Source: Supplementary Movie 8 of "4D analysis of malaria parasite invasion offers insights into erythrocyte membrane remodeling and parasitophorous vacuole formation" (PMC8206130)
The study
The authors use lattice light-sheet microscopy to film live Plasmodium falciparum merozoites meeting human erythrocytes in 3D over time, with and without inhibitors of invasion.

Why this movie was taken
To follow RON3, a protein of the rhoptry bulb (the rhoptry is a secretory organelle at the parasite's apical end). The parasites (3D7 line, CRISPR-edited) carry RON3 tagged with mNeonGreen. Title card colours: parasite, Mitotracker Deep Red (cyan); erythrocyte membrane, Di-4-ANEPPDHQ (white); RON3-mNeonGreen (dark purple through orange to yellow-white colour scale). The movie covers untreated parasites and parasites with R1 peptide, which blocks formation of the tight junction between parasite and host. In the last frame, the left side shows the erythrocyte membrane channel and the right side does not; each also has a narrower view, probably from another angle (not labelled). A clock and a 2 µm scale bar are printed; the frame interval is not stated.

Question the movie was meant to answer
Where is RON3 over time as a merozoite interacts with an erythrocyte, and does R1 peptide change this?

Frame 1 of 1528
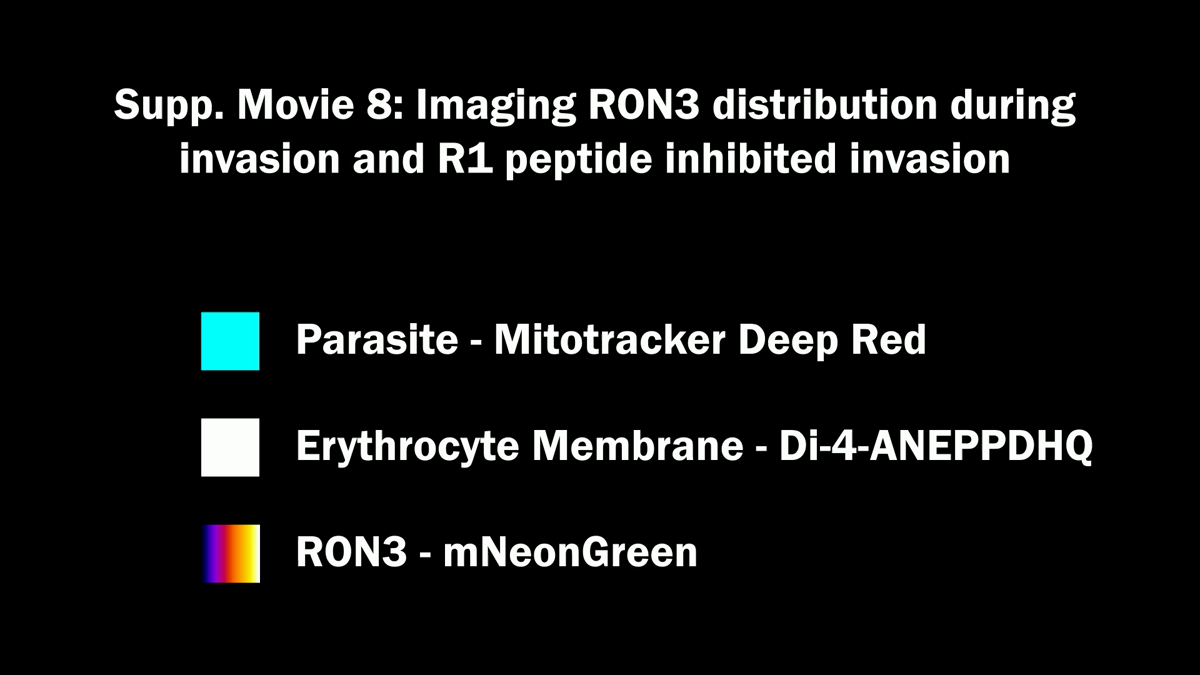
The system is a *Plasmodium falciparum* merozoite, little more than a micrometre long, meeting a human erythrocyte it must enter within about a minute. From other work, the merozoite attaches, turns its apical end to the host and discharges its rhoptries in stages. Neck proteins, including RON2, are inserted into the erythrocyte membrane, where RON2 binds AMA1 on the parasite surface to form the tight junction. The actomyosin motor then drives the merozoite through this ring while the erythrocyte membrane wraps it, and lipids and proteins from the rhoptry bulb probably contribute to the forming parasitophorous vacuole.

RON3, despite its name, sits in the bulb, so RON3-mNeonGreen can report when and where bulb contents leave: a compact apical spot would mean stored protein, and spread around the parasite or into the host would suggest release. R1 peptide occupies the AMA1 groove that RON2 needs, so it tests whether bulb secretion requires a junction or can go ahead without one. MitoTracker marks the parasite and Di-4-ANEPPDHQ the erythrocyte membrane.

No cells are shown yet: this frame is a title card naming the three labels and the two conditions, so the state of the parasite, host and RON3 remains unknown.

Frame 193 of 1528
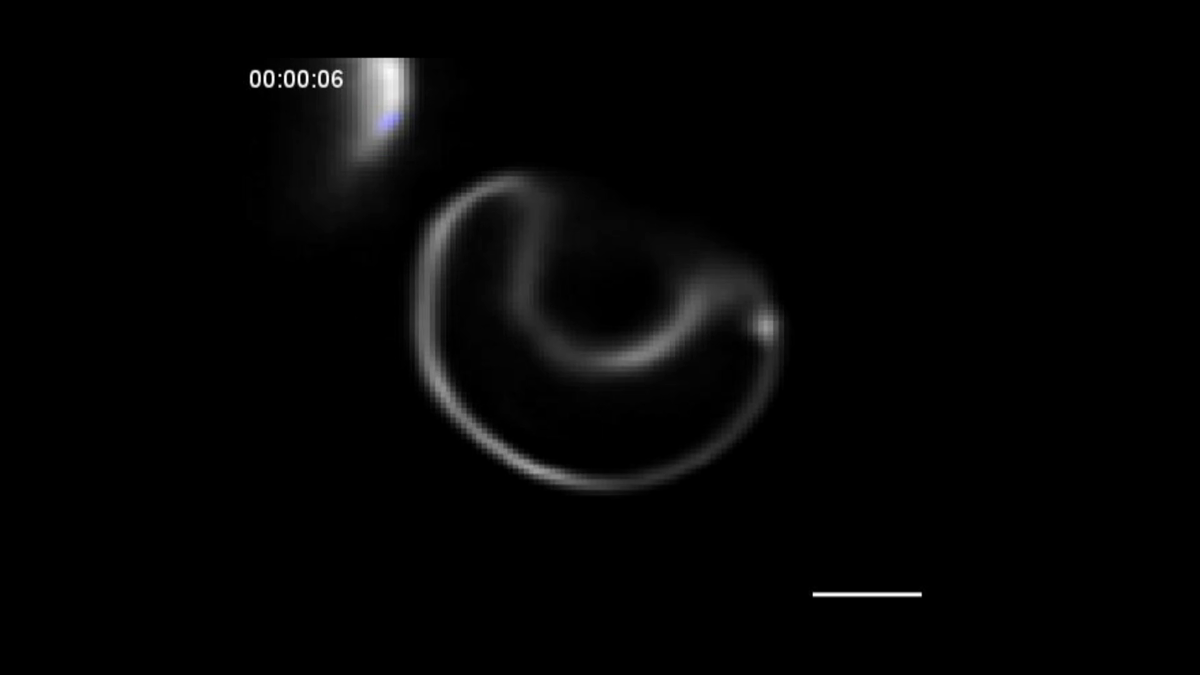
The untreated sequence opens at 6 s with a host erythrocyte that shows no sign of invasion in this optical slice. Di-4-ANEPPDHQ traces one continuous membrane, about 6.5 µm across, around a dark interior, and neither MitoTracker nor clear RON3 signal appears on or inside the cell. A merozoite could still be touching it above or below this plane.

The cell is deeply cupped on one side. The hollow is about 3 µm wide, more than a merozoite needs, and no parasite sits in it, so it is probably the cell's own bowl shape, a dimpled disc cut side-on, rather than an invasion pit. Membrane-inserting dyes can also push erythrocytes toward cups.

A small bright membrane spot on one shoulder could be a fold, a vesicle or an early contact site; without parasite signal there, I would not call it attachment. A strongly stained neighbour carries a faint coloured speck, too weak to assign to RON3 or a parasite.

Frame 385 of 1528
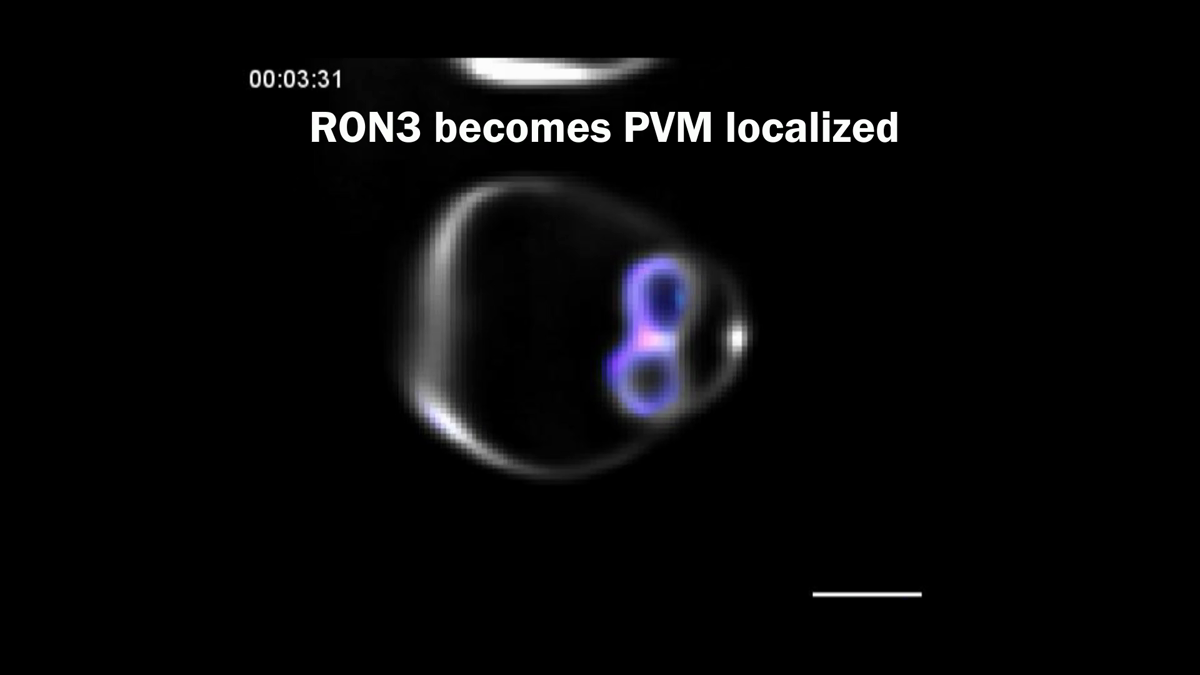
Two merozoites have entered this erythrocyte, and one entry is caught in steps. At 1:10 intense RON3 lay against the wall of the hollow, and a weaker spot sat at a dent in the outer membrane. By 1:16 compact RON3 at the dent was about 1 µm inside, wrapped by infolding host membrane. By 1:23 RON3 had begun to spread around a round body with MitoTracker behind it, so entry and bulb release overlapped within roughly 13 s. The second body, under the hollow, first shows RON3 around it at 2:20; its passage is missed. By 3:31 each was ringed by RON3, about 1.3 µm across.

This fits bulb contents spreading over the new vacuole. Merozoites outside at 1:48 still held saturated spots, so bleaching is unlikely; brief losses of RON3 from the inner bodies are probably parasites leaving the slice. The on-screen label assigns the rings to the vacuole membrane (PVM), which this resolution cannot separate from the parasite surface. The brighter patch where the rings touch is probably overlapping rims.

The host lost its hollow abruptly between 2:52 and 2:59 as a neighbouring erythrocyte swept past, so it was probably pushed or turned. The shoulder spot persisted without a parasite.

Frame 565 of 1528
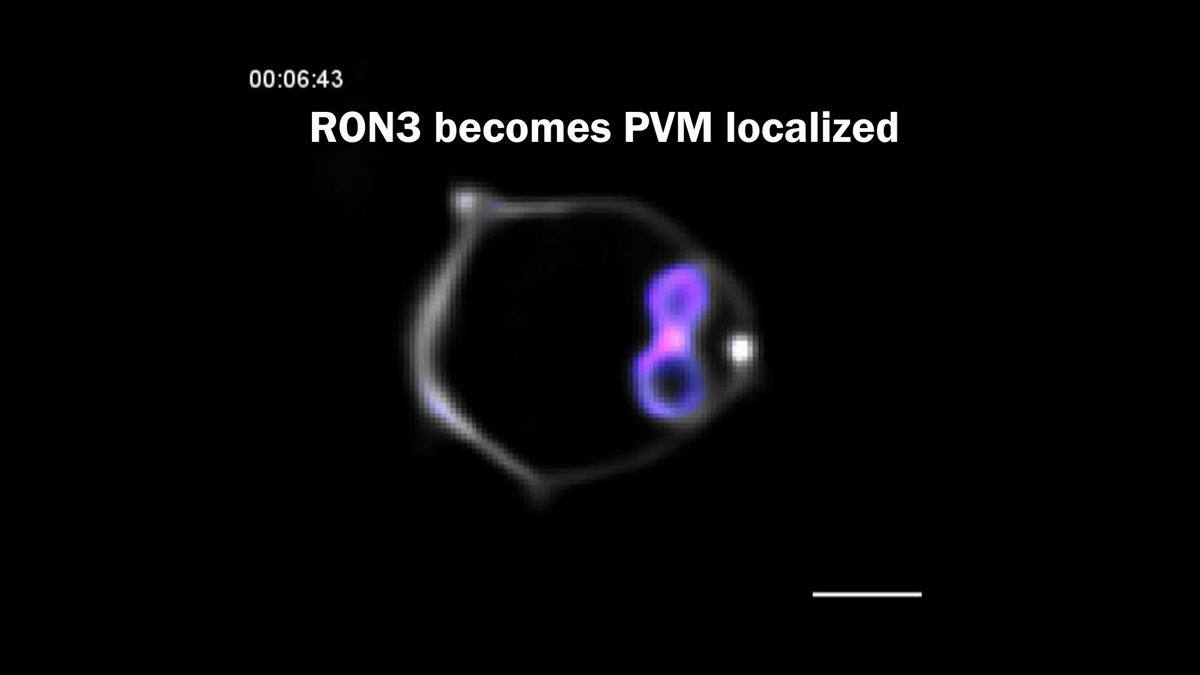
RON3 stays around both internalised parasites for another three minutes. That persistence supports its deposition at the vacuole boundary rather than a brief passage during entry, though membrane and parasite surface still cannot be told apart. MitoTracker specks inside both rings at 4:03 and 4:35 confirm that the shells enclose parasites. The bright RON3 patch between them varies without a steady trend, and the upper ring's centre fills in from 5:39, probably because that parasite tilts or shifts out of the slice.

The host is the part that changes. Its smooth outline develops corners by 4:35, and by 5:39 two have sharpened into small projections away from the parasites, then persist. This resembles early echinocytosis, which in other work commonly follows invasion and is linked to ion fluxes. Dye or light stress could contribute.

A membrane line beside the rings encloses a small dark space under the shoulder. That space was already there at 1:42, while the hollow was still open, so it is probably host cytosol squeezed beside the parasites rather than the hollow closed over.

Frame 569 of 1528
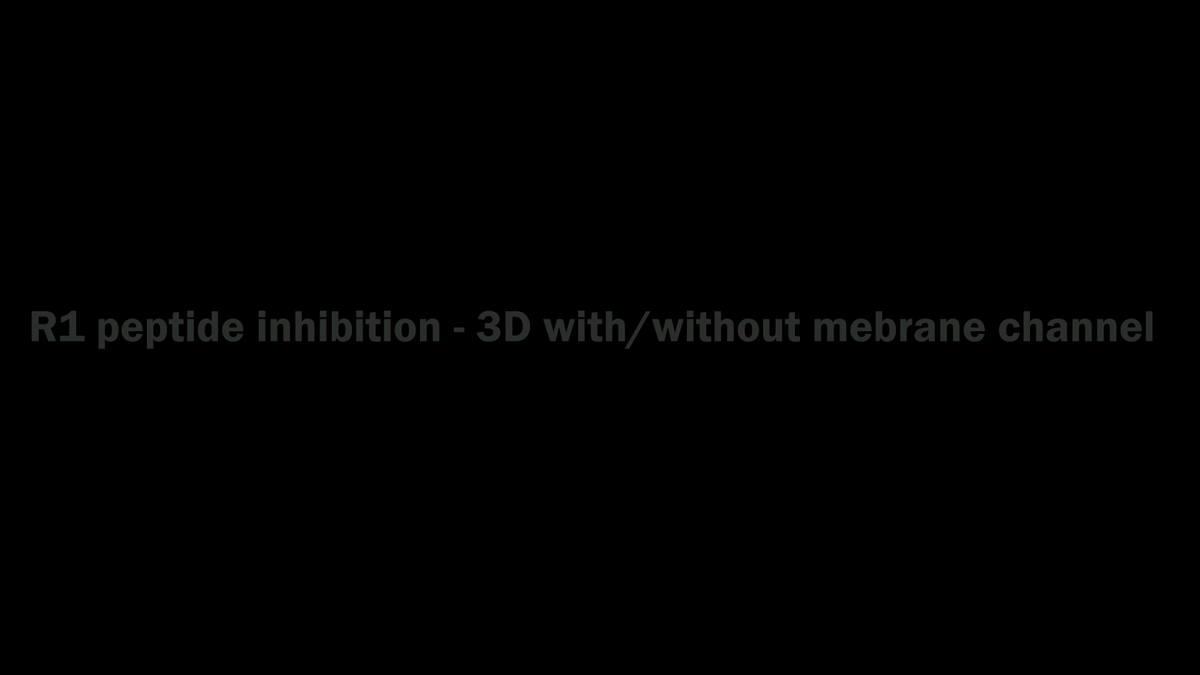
The untreated parasites leave the screen with RON3 still around both of them at 6:43, and no further biology is shown, because this frame only introduces the R1 peptide condition.

The comparison now is between bulb secretion and entry. With AMA1 blocked, RON2 should not anchor a junction, so merozoites should stay outside. If bulb discharge depends on that junction, RON3 should remain a compact apical store. If it does not, RON3 should leave the merozoite, and without a vacuole to receive it, may spread into or along the host membrane or be lost to the medium. In other work, peptides that block AMA1–RON2 still allow strong deformation and echinocytosis, attributed to rhoptry secretion (PMC11441699), so early contact signalling probably survives.

The 3D views should reduce the problem of parasites lying out of the slice, but RON3 projected over a host could look internal. The title announces views with and without the membrane, not a second angle, so depth will have to be judged as the cells or the view turn.

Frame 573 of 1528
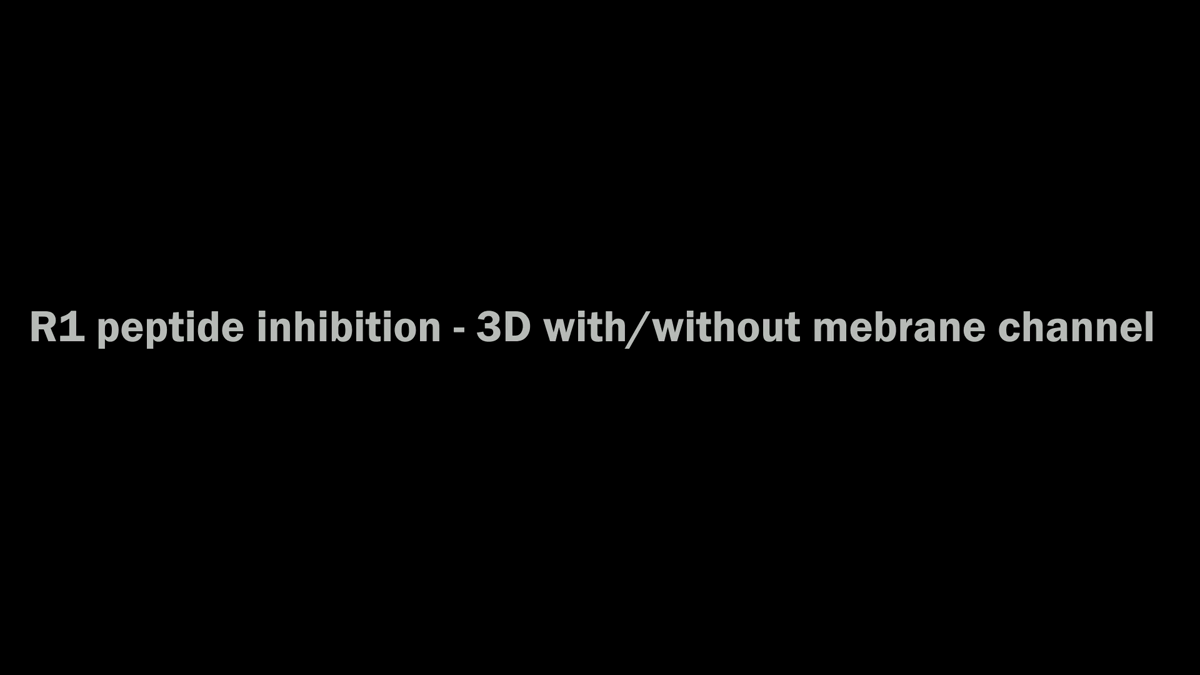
No parasite or erythrocyte is on screen yet; the R1 peptide title is still showing, so nothing new can be said about RON3, and where it goes without a junction remains open.

The removal of the membrane channel in one view matters for reading what follows. Di-4-ANEPPDHQ over the whole erythrocyte surface could hide weak RON3 that has left the merozoite, so the view without it should be the better test for dispersed protein, while the view with it shows whether that protein lies at the host. A persistent compact spot in both would suggest RON3 still stored in the rhoptry bulb. The untreated cells were read from optical slices, so differences in apparent RON3 brightness between the two conditions should not be taken as differences in secretion; its distribution and its change over time within each sequence are safer evidence.

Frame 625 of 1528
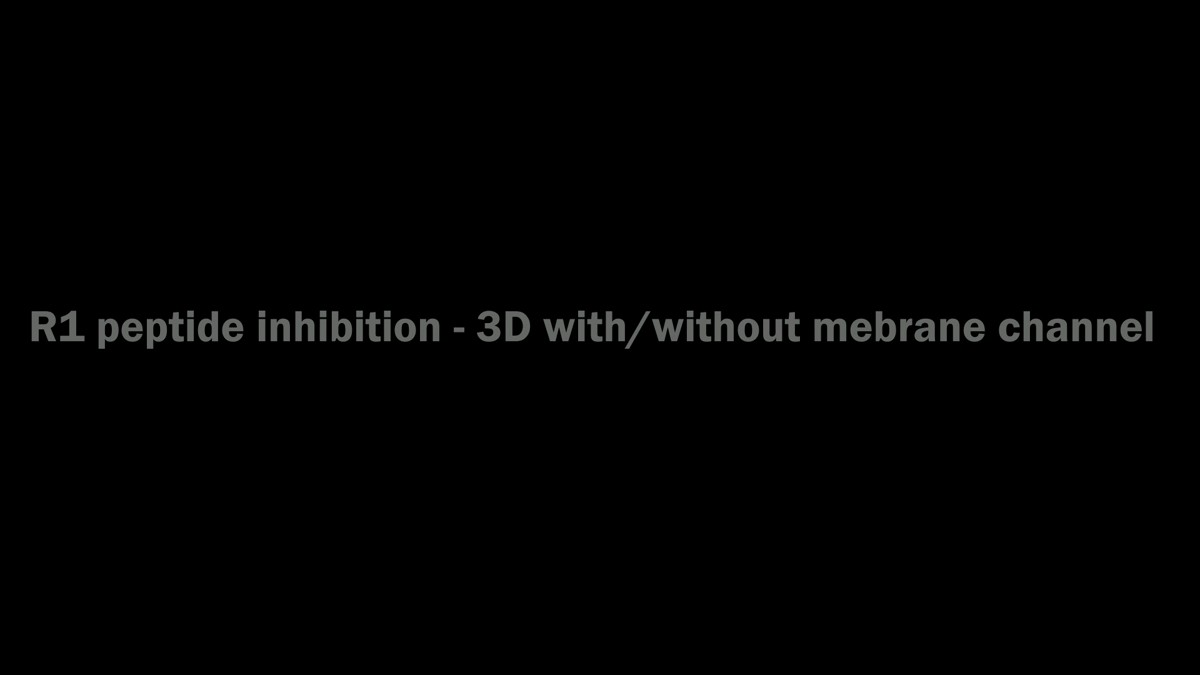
The R1-treated merozoites and their erythrocytes are still not on screen; only the condition title shows as it fades, so this interval says nothing about RON3 and the question of whether bulb discharge needs a junction stays open.

One point will matter when the cells appear. R1 blocks AMA1 from binding RON2, but it should leave the steps before that intact, so a merozoite that never makes productive contact would keep its RON3 store for reasons unrelated to the junction. A compact spot is therefore informative only on a parasite that has clearly engaged its host, for example by deforming the membrane or being followed by echinocytosis. RON3 leaving such a parasite while it remains outside would be the stronger result, since it would separate secretion from entry.

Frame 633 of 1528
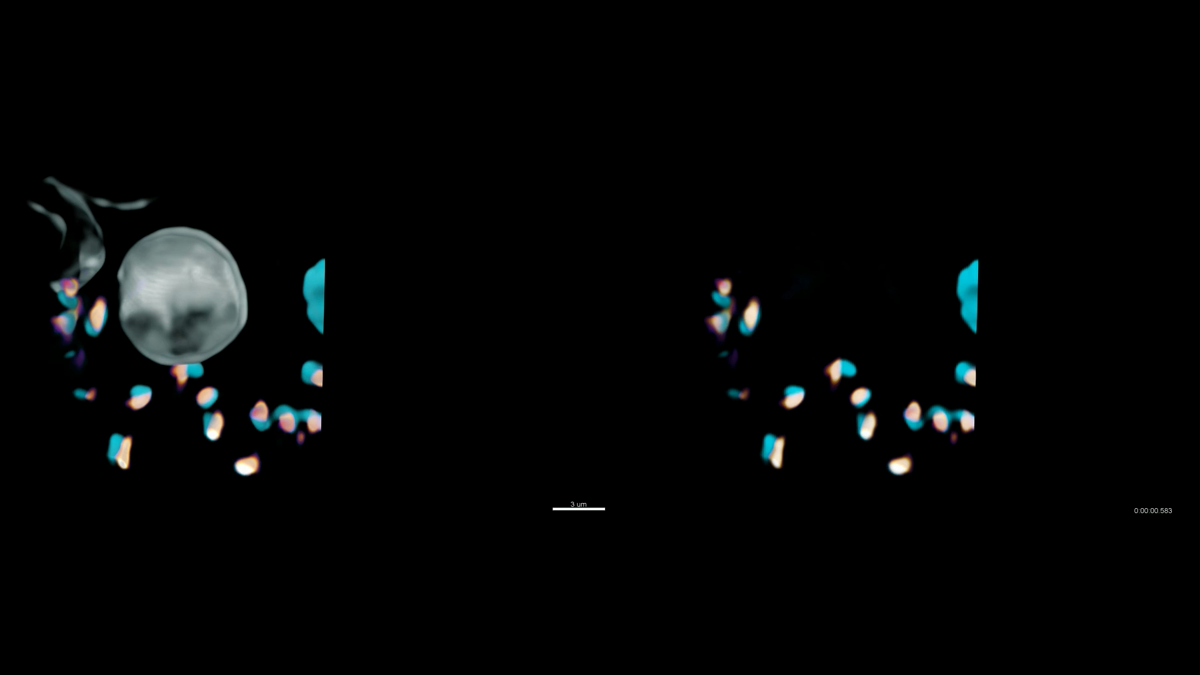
R1-treated merozoites begin with RON3 still stored. At 0.6 s, about a dozen lie outside a smooth, round erythrocyte, most with intense, compact RON3 on one side and MitoTracker on the other. This fits intact polarity, with rhoptry bulbs toward the apical end and the mitochondrion farther back. Their number and scatter suggest a recent egress, though no rupture is shown.

One merozoite touches or overlaps the erythrocyte's edge, but its RON3 and MitoTracker sides lie side by side along the membrane, so its apex is not clearly turned to the host. The membrane-free view shows no clear RON3 within the erythrocyte's outline. Dark patches on its surface could be its natural dimple or shading rather than parasite-driven dents, and it has no spikes.

This is the baseline: the peptide has not visibly emptied the bulbs, but whether a junction is needed for discharge cannot yet be judged. The large MitoTracker body cut off at the volume's edge carries no visible RON3, so it is unlikely to be a mature schizont; a younger infected cell or other debris is possible.

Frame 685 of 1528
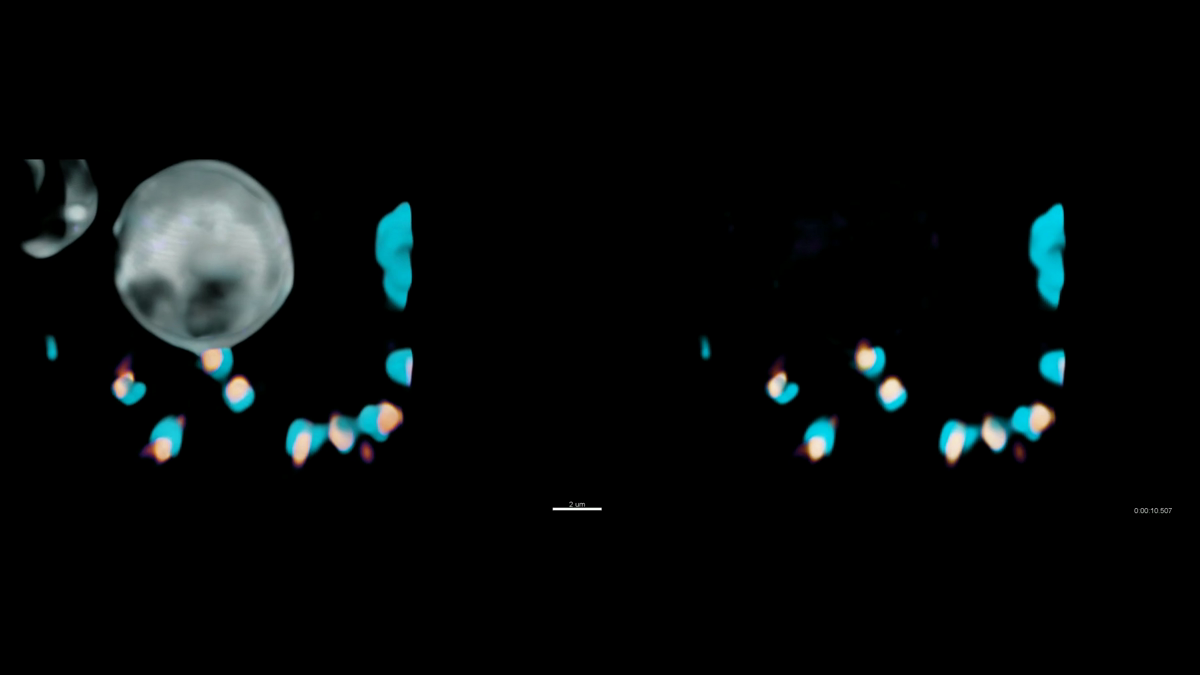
One R1-treated merozoite keeps its contact with the host while its RON3 stays stored, and it briefly points RON3 at the membrane. It keeps to the same site throughout the interval. Its RON3 and MitoTracker lie side by side along the membrane until about 7 s. In the volume first shown near 8.8 s, RON3 faces the erythrocyte with the mitochondrion mostly behind, and the erythrocyte edge tapers into a small point at the contact. A new volume appears only about every 2.9 s, and this one is still on screen at 10.5 s, so the apex-first pose and the point rest on one observation. They suggest reorientation and adhesion pulling on the membrane, but a tilt of the parasite could mimic them. In other work, adhesins released before junction formation support this step, so it should survive AMA1 blockade.

RON3 remains a compact, intense body there, as in the free merozoites, which tumble and drift. Faint RON3-channel specks over the erythrocyte are scattered away from the contact, so they are probably background rather than injected protein. The erythrocyte's apparent growth is only the view zooming in.

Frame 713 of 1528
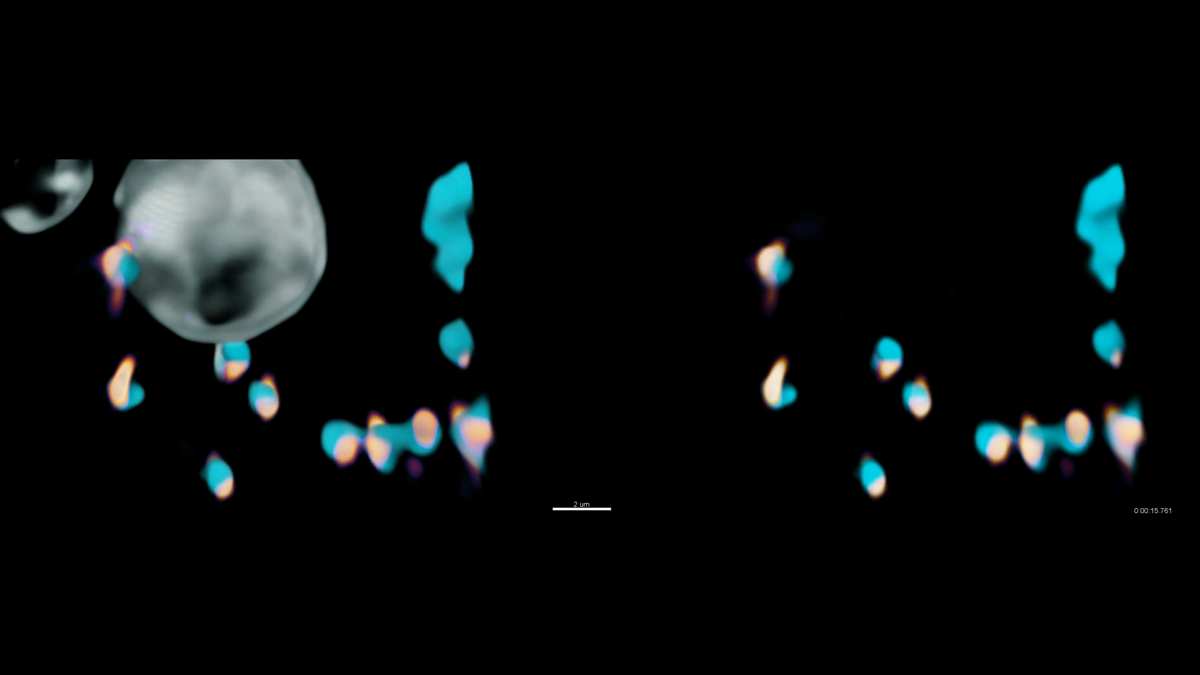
The attached R1-treated merozoite turns over without letting go or visibly emptying its bulb. By 11.7 s its MitoTracker side faces the erythrocyte and its RON3 points away, and the next volume, still shown at 15.8 s, repeats that pose. A thin Di-4-ANEPPDHQ-stained strand now runs from the erythrocyte along its flank toward the RON3 end. The parasite probably still holds host membrane near its apex and has swung round on a pulled-out tether; membrane folded over its side would look similar. So fast a turn suggests a loose attachment rather than an apex locked to the host, as expected without a junction.

A second merozoite now lies at the erythrocyte's flank, with RON3 outward, possibly arriving from the nearby pair. The faint RON3 channel patch beside it predates its arrival, so it is not evidence of injection. RON3 tails on this and other parasites could be release or motion blur. Overall, adhesion survives R1, while stored RON3 stays with the parasites.

